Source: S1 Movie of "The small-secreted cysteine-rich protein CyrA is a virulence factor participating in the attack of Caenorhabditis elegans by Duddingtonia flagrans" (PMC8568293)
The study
D. flagrans catches nematodes in adhesive trapping networks, grows through their cuticle and digests them. The authors study CyrA, a small cysteine-rich fungal protein with a predicted secretion signal, using fluorescent fusions, gene deletions and expression in worms, and ask what it does in the attack on Caenorhabditis elegans.

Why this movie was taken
To follow tagged CyrA over time in live fungus with captured worms. Fungal strain sNH30 carries CyrA-GFP under the cyrA gene's own promoter; it was incubated with C. elegans on thin low-nutrient agar for 24 h at 28°C. Single view: brightfield (grey) overlaid with the GFP channel (green, CyrA-GFP). The worm strain is not stated for this movie, nor whether the worms' own fluorescence adds to the green. One image per minute; the printed clock runs from 0 to 05:49:00, read here as 5 h 49 min. Scale bar 20 µm.

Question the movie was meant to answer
Where is the CyrA-GFP signal in the fungus and captured worm, and does its position or brightness change over time?

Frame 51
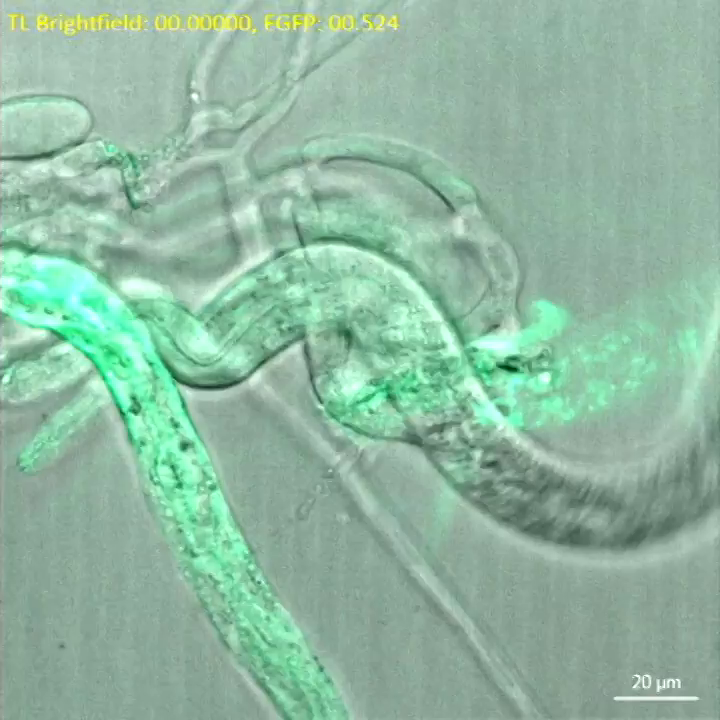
*Duddingtonia flagrans* makes its living here as a predator: starved hyphae fuse into adhesive loops that hold nematodes. In work on this group of fungi, a trap cell then pierces the cuticle, swells into an infection bulb and sends feeding hyphae through the body. CyrA's predicted secretion signal suggests export through the ER and secretory vesicles, and the many cysteines probably form disulfides that stabilise it outside the cell. Because the native promoter drives CyrA-GFP, the signal can report both where the fungus makes the protein and where it accumulates.

The attack is already under way. Curved trap hyphae enclose a bent worm, and these hyphae carry only faint signal, so CyrA-GFP is not abundant throughout the trap. This worm is probably still alive: its far end is motion-blurred, and much of the speckled fluorescence beside it is best read as worm tissue displaced between the two exposures, not as protein released into the medium. A slim, granular rod ending in a bright hook also projects from behind the bend, probably part of another captive. A further worm-like body glows strongly along its length, brightest near the trap mass, around dark granules or vacuoles. That could be CyrA-GFP in the prey or in fungus growing inside it, but gut autofluorescence, or the worm's own label, could also contribute. No penetration site or infection bulb can be identified with confidence yet.

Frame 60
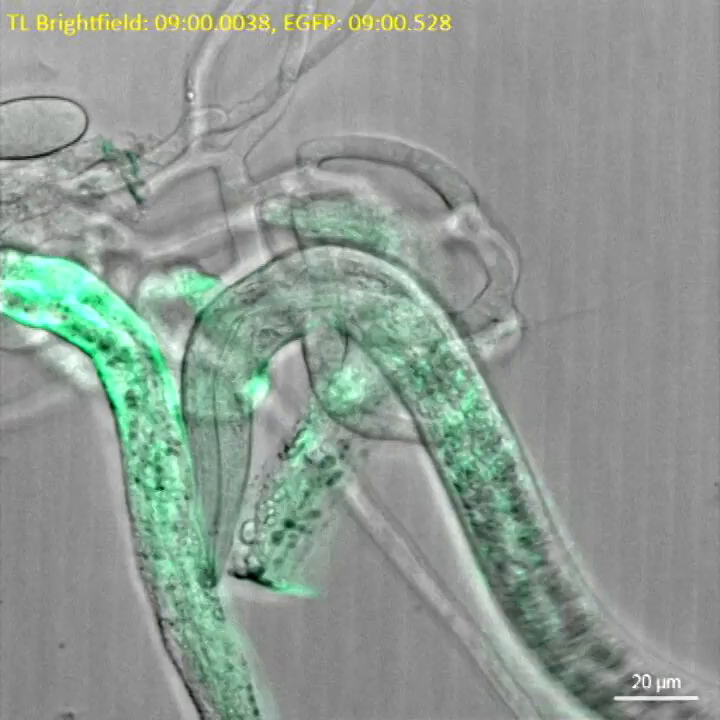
The captured worm is alive and fighting: over nine minutes its narrow end folds and straightens while its longer part swings and even coils, yet the mid-body stays at the trap. Muscle and nerve still work, so the adhesive hold precedes paralysis. The brightly fluorescent worm also shifts its free part, by its own effort or pushed by its neighbour; being alive would make gut fluorescence a stronger alternative to CyrA-GFP.

The slim granular body behind the bend is probably a third captive, with its own granules and droplets: it projects past one side of the trap, then hangs from the small loop on the other.

A rounded, granular signal stays at that loop while the bodies move, a candidate for local CyrA at an attack site, though held prey tissue fits too. The field-wide haze drops in a single step with the display or background level, not with CyrA loss; most trap hyphae now show almost no signal, so their earlier faint glow was largely background.

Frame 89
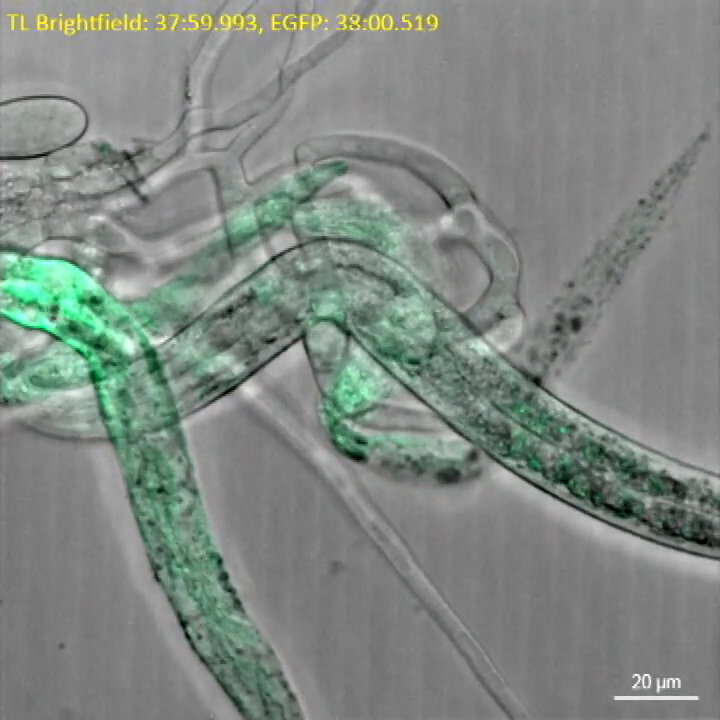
The fungus is breaching the large worm while it still fights. A thin line of CyrA-GFP marks the face of the small trap cell pressed into the inner side of the bend. It is clear by about 15 minutes and stays while worm tissue around it dims, so CyrA probably gathers at the contact before entry. Faint rounded bodies then appear inside the worm: one beneath the neighbouring trap hypha from about 34 minutes, one directly above the contact line from about 36. These are probably young infection bulbs; CyrA-mCherry marks such bulbs in other work (PMC11237121).

The worm's free part makes swings of about 10 µm or more per minute until about 32 minutes, then moves much less, so its struggle fades as the bulbs appear. Early paralysis, exhaustion or firmer restraint could explain this.

Gut granules begin only beyond the bend, so the trapped narrow end is probably the head, and a rounded, weakly fluorescent structure at the front of the gut is probably the pharynx's terminal bulb, not fungus. Fluorescent puncta follow two granular rows flanking a central line, the layout of intestine, whose granules fluoresce in GFP's range (PMC11708769). A slender, faintly fluorescent end and a droplet-filled tail belong to other captives. The bright worm's free part dims; trap hyphae remain nearly dark.

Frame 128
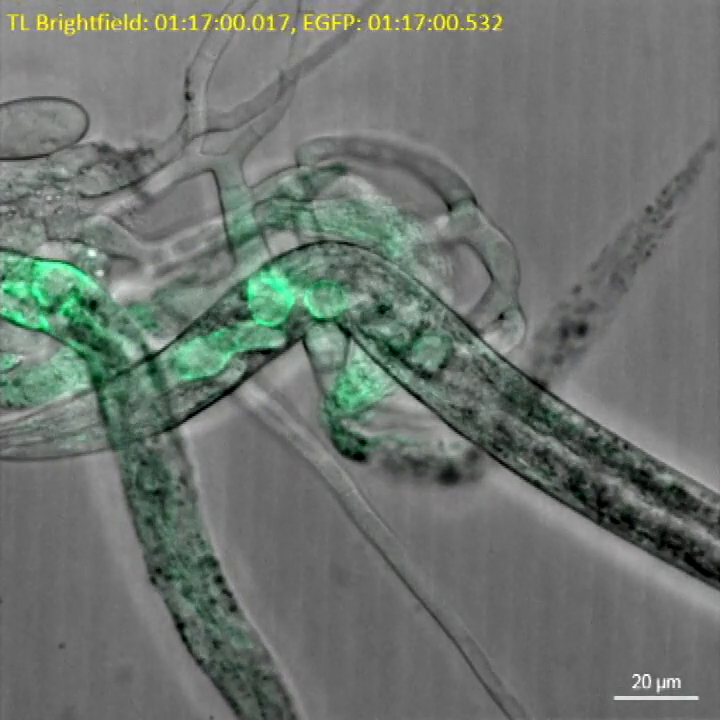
The fungus is now colonising the large worm, and CyrA-GFP accumulates where it does so. The two young bulbs sharpen into spheres; the one beneath the trap hypha reaches about 10 µm and brightens about fourfold, most on the side facing that hypha. A third, oval body nearer the head tip brightens over the same minutes while still separate. From about 54 minutes it sends a process back toward the bulbs, reaching them by about 70. A swollen fungal cell putting out a hypha fits best, though pharyngeal tissue carrying the signal is possible. Signal is strongest toward the edges of these structures, consistent with secretory compartments, membrane or wall, or cytoplasm around a vacuole.

The trap hypha adjoining this site also brightens slowly while the outer loop stays nearly dark, so cyrA is probably switched on locally during invasion. Gut puncta fade meanwhile, so gut autofluorescence cannot explain this rise.

The worm is not yet still: its free part jerks, by about 10 µm in a minute at 47–48 minutes, and shifts slightly once more at about 1 hour. Immobility therefore follows bulb formation, consistent with paralysis developing during invasion. The presumed pharyngeal bulb loses its outline; a small fluorescent ring nearby may be another fungal cell. The other bright body resolves into rounded compartments, suggesting fungus inside it.

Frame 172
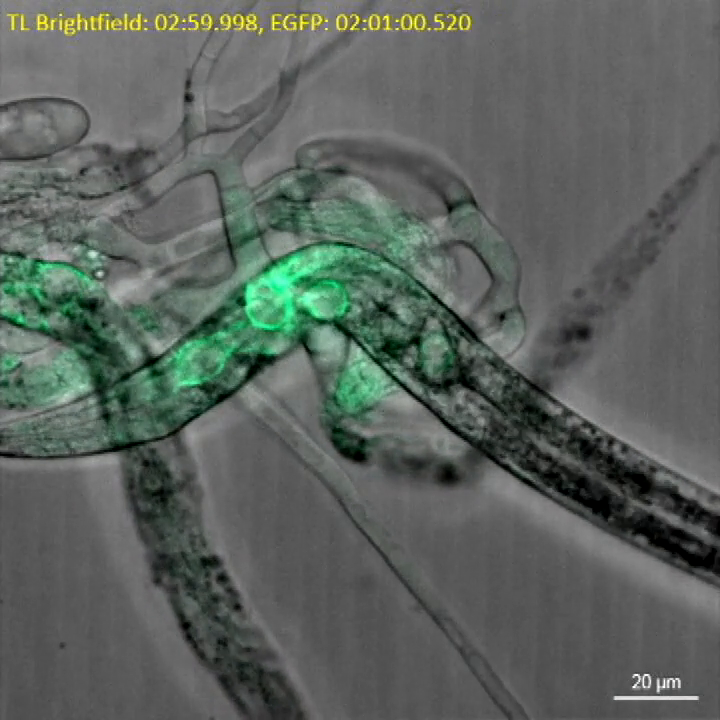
The fungus is moving from entry to feeding growth. From about 1 h 20 min, a fluorescent process emerges from the infection bulb and spreads under the cuticle along the outer side of the worm's bend, reaching 20–25 µm by 2 h 01 min. This is probably a trophic hypha.

CyrA-GFP keeps building in the bulb, the neighbouring sphere and especially the outgrowth's base. Rims stay brightest, but the centres of both spheres gain signal too, so the cells are still being loaded rather than emptied. The rims fit cytoplasm pressed outward by vacuoles, or CyrA in the secretory pathway or at the wall; this resolution cannot separate them. The oval body develops a bright edge around a darker centre. Toward the end, weak diffuse signal starts to spread into the head beyond this oval; secreted CyrA, fine hyphae or altered host autofluorescence could produce it.

The smaller ring elongates but stays weak, so its identity remains uncertain. The other bright worm dims, narrows and looks more ragged, consistent with digestion, though focus may contribute. The outer trap loop is faintly fluorescent, so expression may be enriched, rather than exclusive, near invasion.

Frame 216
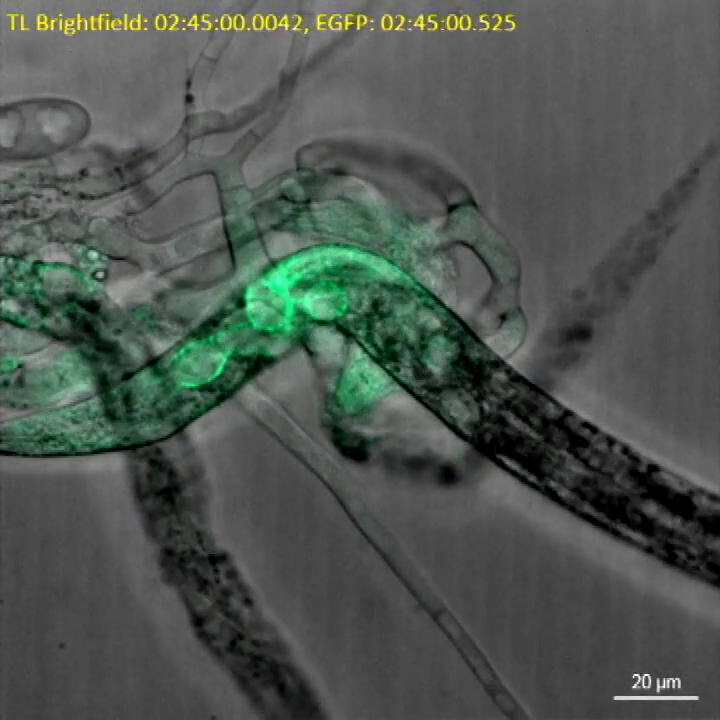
The fungus is pushing its feeding growth further into the prey. The trophic hypha under the cuticle lengthens to about 40 µm, rounding the bend as a smooth, continuous band. That is roughly 0.35 µm per minute, and its gradual advance fits tip growth; invasive hyphae of the relative *Arthrobotrys oligospora* grow at about 0.7 (PMC13679648). CyrA-GFP now fills more of this hypha but remains strongest at the bulb and the hypha's base, so production or retention probably still centres on the entry site. The oval body becomes a smooth shell with a bright rim and dark centre, as a swollen, vacuolated fungal cell would.

Fluorescence also fills the worm's body. In the head it spreads from the infected side toward the tip, roughly doubling and stopping at the cuticle, while lengthwise tissue lines there turn granular by about 2 h 32 min. It rises within the bend too. CyrA released into the worm would explain this, but so would fine hyphae or autofluorescence of dying tissue. In a companion movie, CyrA-mCherry fills the head similarly after bulb formation; uninvaded worms on brefeldin-treated traps show little rise.

Beyond the labelled hypha, the gut's central line and paired rows are lost progressively away from the bend, giving way to coarse, dark granules. Secreted enzymes would explain this, but so would autolysis. The smaller ring blurs beside a pale, weakly fluorescent area of uncertain identity.

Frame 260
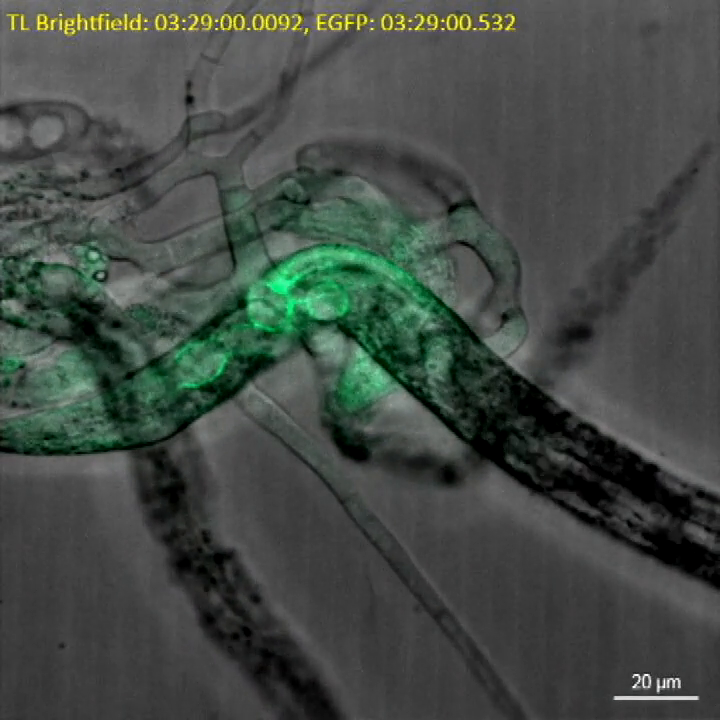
Digestion is now outpacing visible fungal growth. In the large worm, the coarse, granular zone spreads farther from the bend. A clear pocket opens among the dark gut granules by 2 h 52 min, widens by 3 h and persists to about 3 h 22 min before becoming less distinct. Loss of tissue integrity, with granules and fluid being redistributed, would explain this; enzymes spreading ahead of the hyphae are a likely cause, though autolysis remains possible.

The labelled trophic hypha gains only about 5 µm: at its earlier rate it should have added about 15 µm. Its tip has probably slowed or left the focal plane. The pale, weakly fluorescent area deeper in the worm becomes a curved, elongated shape, making a second trophic hypha more plausible, but its outline is still too soft to be sure.

CyrA-GFP dims over much of the bulb yet reaches its highest level at the hypha's base, and it persists in thin rims around the swollen cells. That suggests local retention or continued supply, since bleaching cannot brighten the base. Diffuse signal in the head stops rising, while within the bend it still increases slightly.

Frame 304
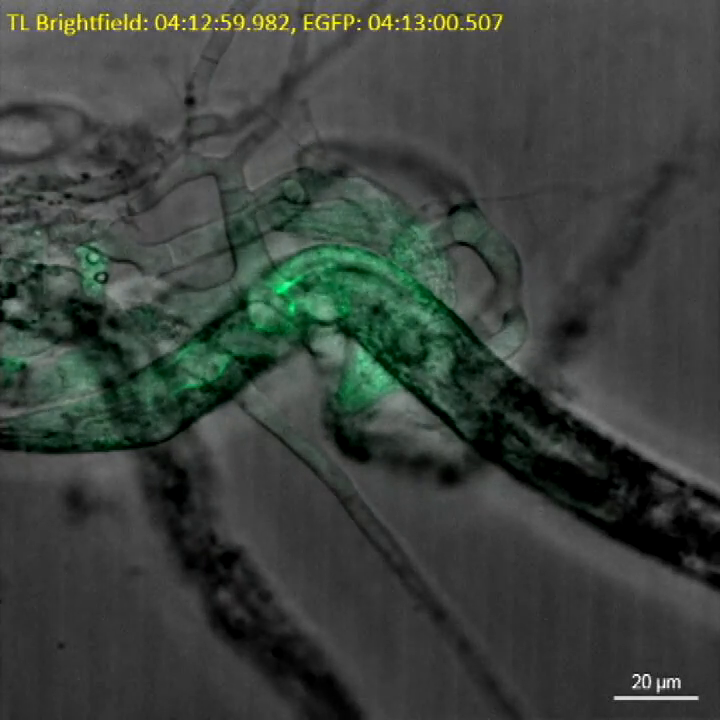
Breakdown of the large worm has reached well into its free part. The remaining gut rows there give way to coarse dark clumps and clear pockets by 3 h 36 min, and the clumps keep shifting while the cuticle holds its shape. The pose is unchanged, so digestion or autolysis, rather than muscle, probably moves this material.

By about 4 h 06 min, a smooth, faintly fluorescent edge surrounds an elongated dark area in this zone. A trophic hypha advancing through the gut would fit, but so would fluid flowing around a tissue clump. The curved shape nearer the bend remains ambiguous.

CyrA-GFP fades from the rims of the bulb and neighbouring sphere and dims along the hypha under the cuticle, leaving bright spots at the entry site. Lower production, export or turnover could explain this; bleaching and some focus drift may contribute. The swollen oval also loses its continuous rim. Fine, unlabelled filaments become visible beside the trap, possibly new hyphae.

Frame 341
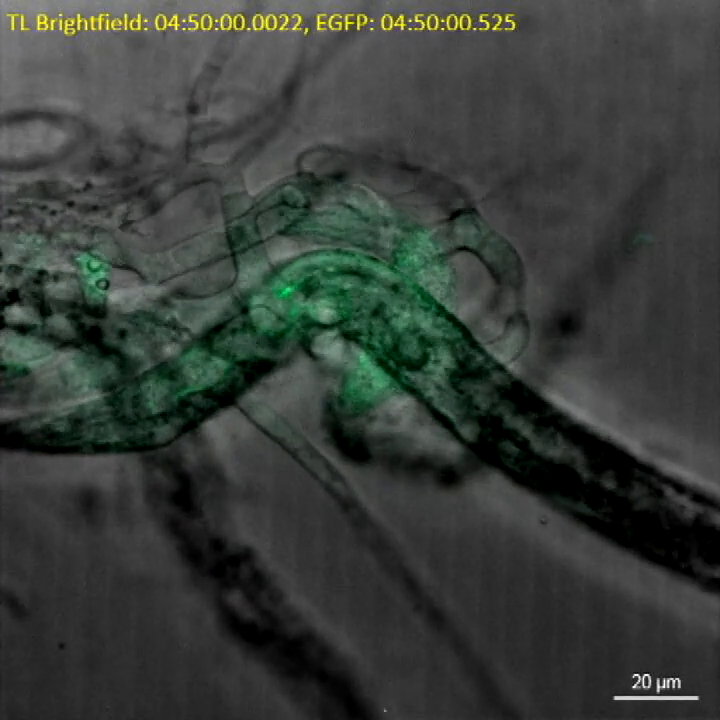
The fungus appears to be winding down CyrA-GFP at its entry site while the prey's contents go on loosening. The signal there shrinks from several spots to essentially one at the base of the trophic hypha, itself about a quarter dimmer, and the hypha dims further without clear elongation. Reduced synthesis, export or turnover would fit. Focus drift contributes, since the outer trap arch sharpens, but a compact fluorescent cell in the neighbouring prey mass, containing two droplets or vacuoles, brightens by about a quarter. General bleaching therefore cannot explain all the loss, though that cell's identity is uncertain. Granular material between the bend and the outer loop also holds its signal.

In the large worm's free part, dark clumps and clear pockets rearrange into a more even, dark mass inside an intact cuticle, consistent with continued digestion or autolysis. The smooth edge there is no longer distinct, so fluid around a clump now seems at least as likely as a hypha. Diffuse signal fades in the head but largely persists near the bend, where secreted CyrA, unfocused fungus and autofluorescent remains cannot be separated.

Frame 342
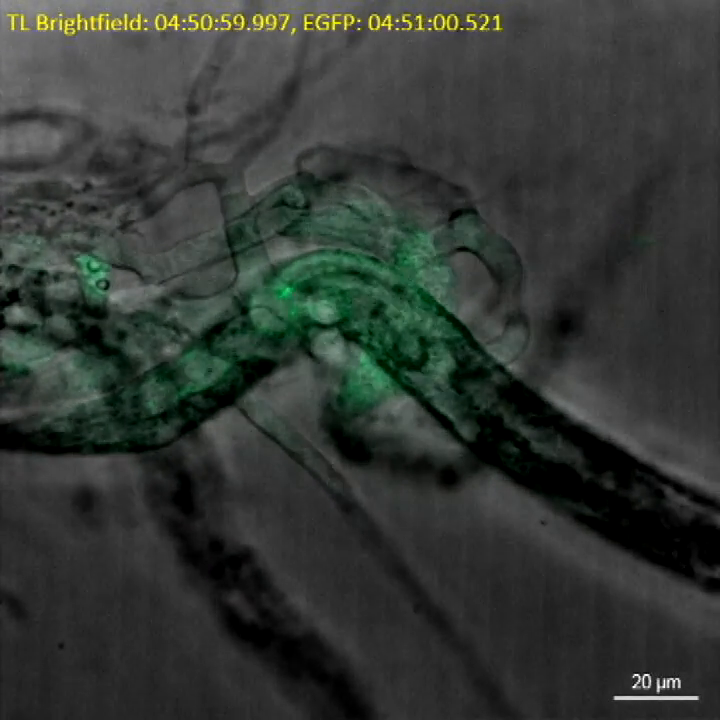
The attack does not visibly advance in this single minute: the worm's pose, the dark mass in its free part and the extent of the trophic hypha stay the same. The brightest CyrA-GFP spot also holds its place at the hypha's base. That fits a fairly stable accumulation, perhaps a secretory compartment or a deposit at the wall, better than one fast-moving vesicle, though a minute is a short test.

The spot loses about a tenth of its brightness and the hypha about a twentieth, while the bulb and the droplet-containing cell scarcely change. Trap hyphae and the pale round bodies inside the bend soften slightly at the same moment, so a small focus shift explains these minute-scale differences better than a burst of secretion or loss. Such shifts can add to the dimming described earlier, but a change this small cannot account for the steady decline over the preceding half hour.

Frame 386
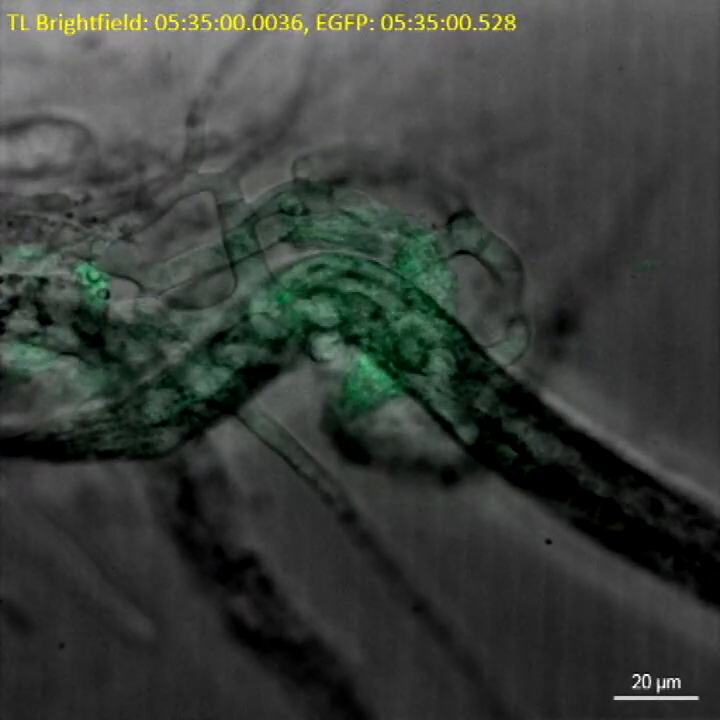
The fungus is losing its last concentrated CyrA-GFP accumulation at the entry site. The spot at the base of the trophic hypha keeps its place but weakens steadily throughout, losing about two-fifths of its peak signal and remaining only as a faint patch by 5 h 35 min, while the hypha under the cuticle dims and its smooth band breaks up. Lower synthesis, export or turnover would fit, as would emptying of the cell into vacuoles. Focus drifts again, blurring the outer trap arch, but the droplet-containing cell and the patch beneath the bend stay bright, so uniform bleaching cannot explain the loss. My winding-down reading regains support.

In the large worm, pale rounded spaces open among the dark clumps just beyond the bend, consistent with further digestion or with unlabelled, vacuolated fungus; no advancing CyrA-GFP-rich tip is visible.

Away from the prey, the fungus extends a new hypha. A blunt-ended, unlabelled filament comes into view after about 5 h 10 min, and from about 5 h 22 min its tip advances by roughly 9 µm in 13 minutes, close to 0.7 µm per minute. Part of its appearance is focus, but the moving tip is growth, possibly fed by the catch.

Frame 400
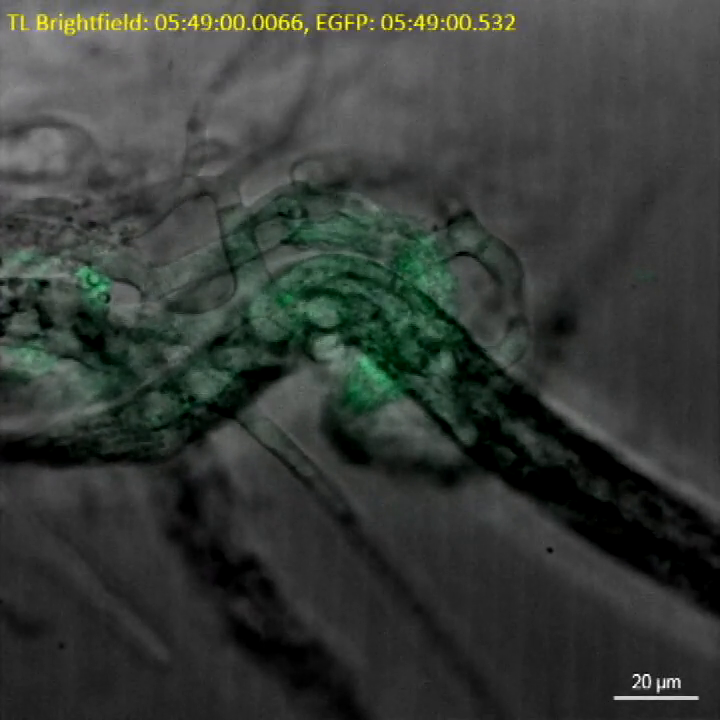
The fungus is still extending hyphae outside its prey as this attack ends. The blunt-ended filament away from the worm advances about 7 µm in 14 minutes while debris beside it stays put, so tip growth continues at about 0.5 µm per minute. Nutrients from the catch may feed it, but no connection is visible, and it carries no obvious CyrA-GFP. A small rounded outline sharpens beside a trap hypha, possibly a new branch or a focus change.

Within the large worm's bend, smooth-edged pale spheres become clearer, fitting vacuolated fungal cells or fluid pockets in digested tissue. CyrA-GFP stays low at the entry site, with only weak specks. The trophic hypha's edge is clearer again, so its apparent break-up was at least partly focal.

Overall, CyrA-GFP first marked a trap-cell contact, rose in the bulbs and young trophic hypha as diffuse signal appeared in the head and bend, then declined as digestion progressed. Probably cyrA acts mainly early inside prey; this movie cannot show its function or prove secretion.

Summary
*D. flagrans* holds nematodes in adhesive hyphal loops, enters them and grows inside while the prey breaks down. CyrA-GFP lines the contact face of a trap cell by about 15 minutes, and rounded fungal cells, most likely infection bulbs, appear inside the large worm's probable head from about 34–36 minutes and are bright by 1 h 17 min. The worm made large swings until about 32 minutes and smaller, intermittent movements until about 1 hour, so it became still only after invasion began, probably paralysed. From about 1 h 20 min, a labelled trophic hypha grew under the cuticle, reaching about 40 µm by 2 h 45 min, then visibly slowed or left focus. Between about 1 h 50 min and 3 h, diffuse signal filled the head and bend as tissue there turned granular. Gut organisation collapsed into clumps and clear pockets, well beyond the labelled hypha by 3 h 36 min, consistent with secreted enzymes or autolysis. CyrA-GFP declined in the bulb after about 2 h 20 min; the accumulation at the hypha's base peaked near 3 h 30 min, shrank to one spot by 4 h 50 min and was faint by 5 h 35 min. A hypha outside the prey was still growing at the end.

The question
Partly answered. CyrA-GFP is most concentrated in probable infection bulbs and the young trophic hypha, after an early line at a trap contact, with weaker signal in nearby trap hyphae. Its position and brightness both change: the bulb is bright at 1 h 17 min and brightest near 2 h 20 min; rims, the hypha and its base dominate at 3 h 29 min; one spot remains at 4 h 50 min; only weak specks remain at the entry site at 5 h 49 min. Focus drift and bleaching contribute to the late dimming, but some structures hold their signal and one cell brightens. Diffuse signal also fills the infected head, as CyrA-mCherry does in a companion movie, so release into the worm is plausible. It is not proven, since autofluorescence of dying tissue or unfocused fungus could look the same. The movie does not test function.

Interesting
1. CyrA-GFP persists as a spot at the trophic hypha's base, rather than at its visible tip, past 5 h 13 min, although it fades steadily from about 4 h 20 min. This could be a secretory compartment or a wall deposit. Its position is fairly certain, its nature is not. Co-imaging ER, vesicle and membrane markers, with FRAP, would distinguish stable retention from ongoing supply.

2. CyrA-GFP gathers at a trap-cell contact some 20 minutes before a bulb appears there, and the trap hypha beside the other bulb brightens while the outer loop stays nearly dark until later. Prey contact or penetration may direct CyrA and switch cyrA on locally; moderately sure, because cytoplasm could also carry protein. A nuclear-localised cyrA-promoter reporter, with a constitutive control, would test expression; a cuticle marker would show whether the line lies outside the worm.

3. Diffuse signal and tissue breakdown both run ahead of the labelled hypha. Diffusing fungal proteins could explain them, but autolysis, autofluorescence or unlabelled hyphae could too, so confidence in the cause is low. Spectral or lifetime imaging, an unlabelled fungus as control, constitutive cytoplasmic labelling with z-stacks, and comparison with worms killed without fungus would help; repeating it in a cyrA deletion would ask whether CyrA contributes.

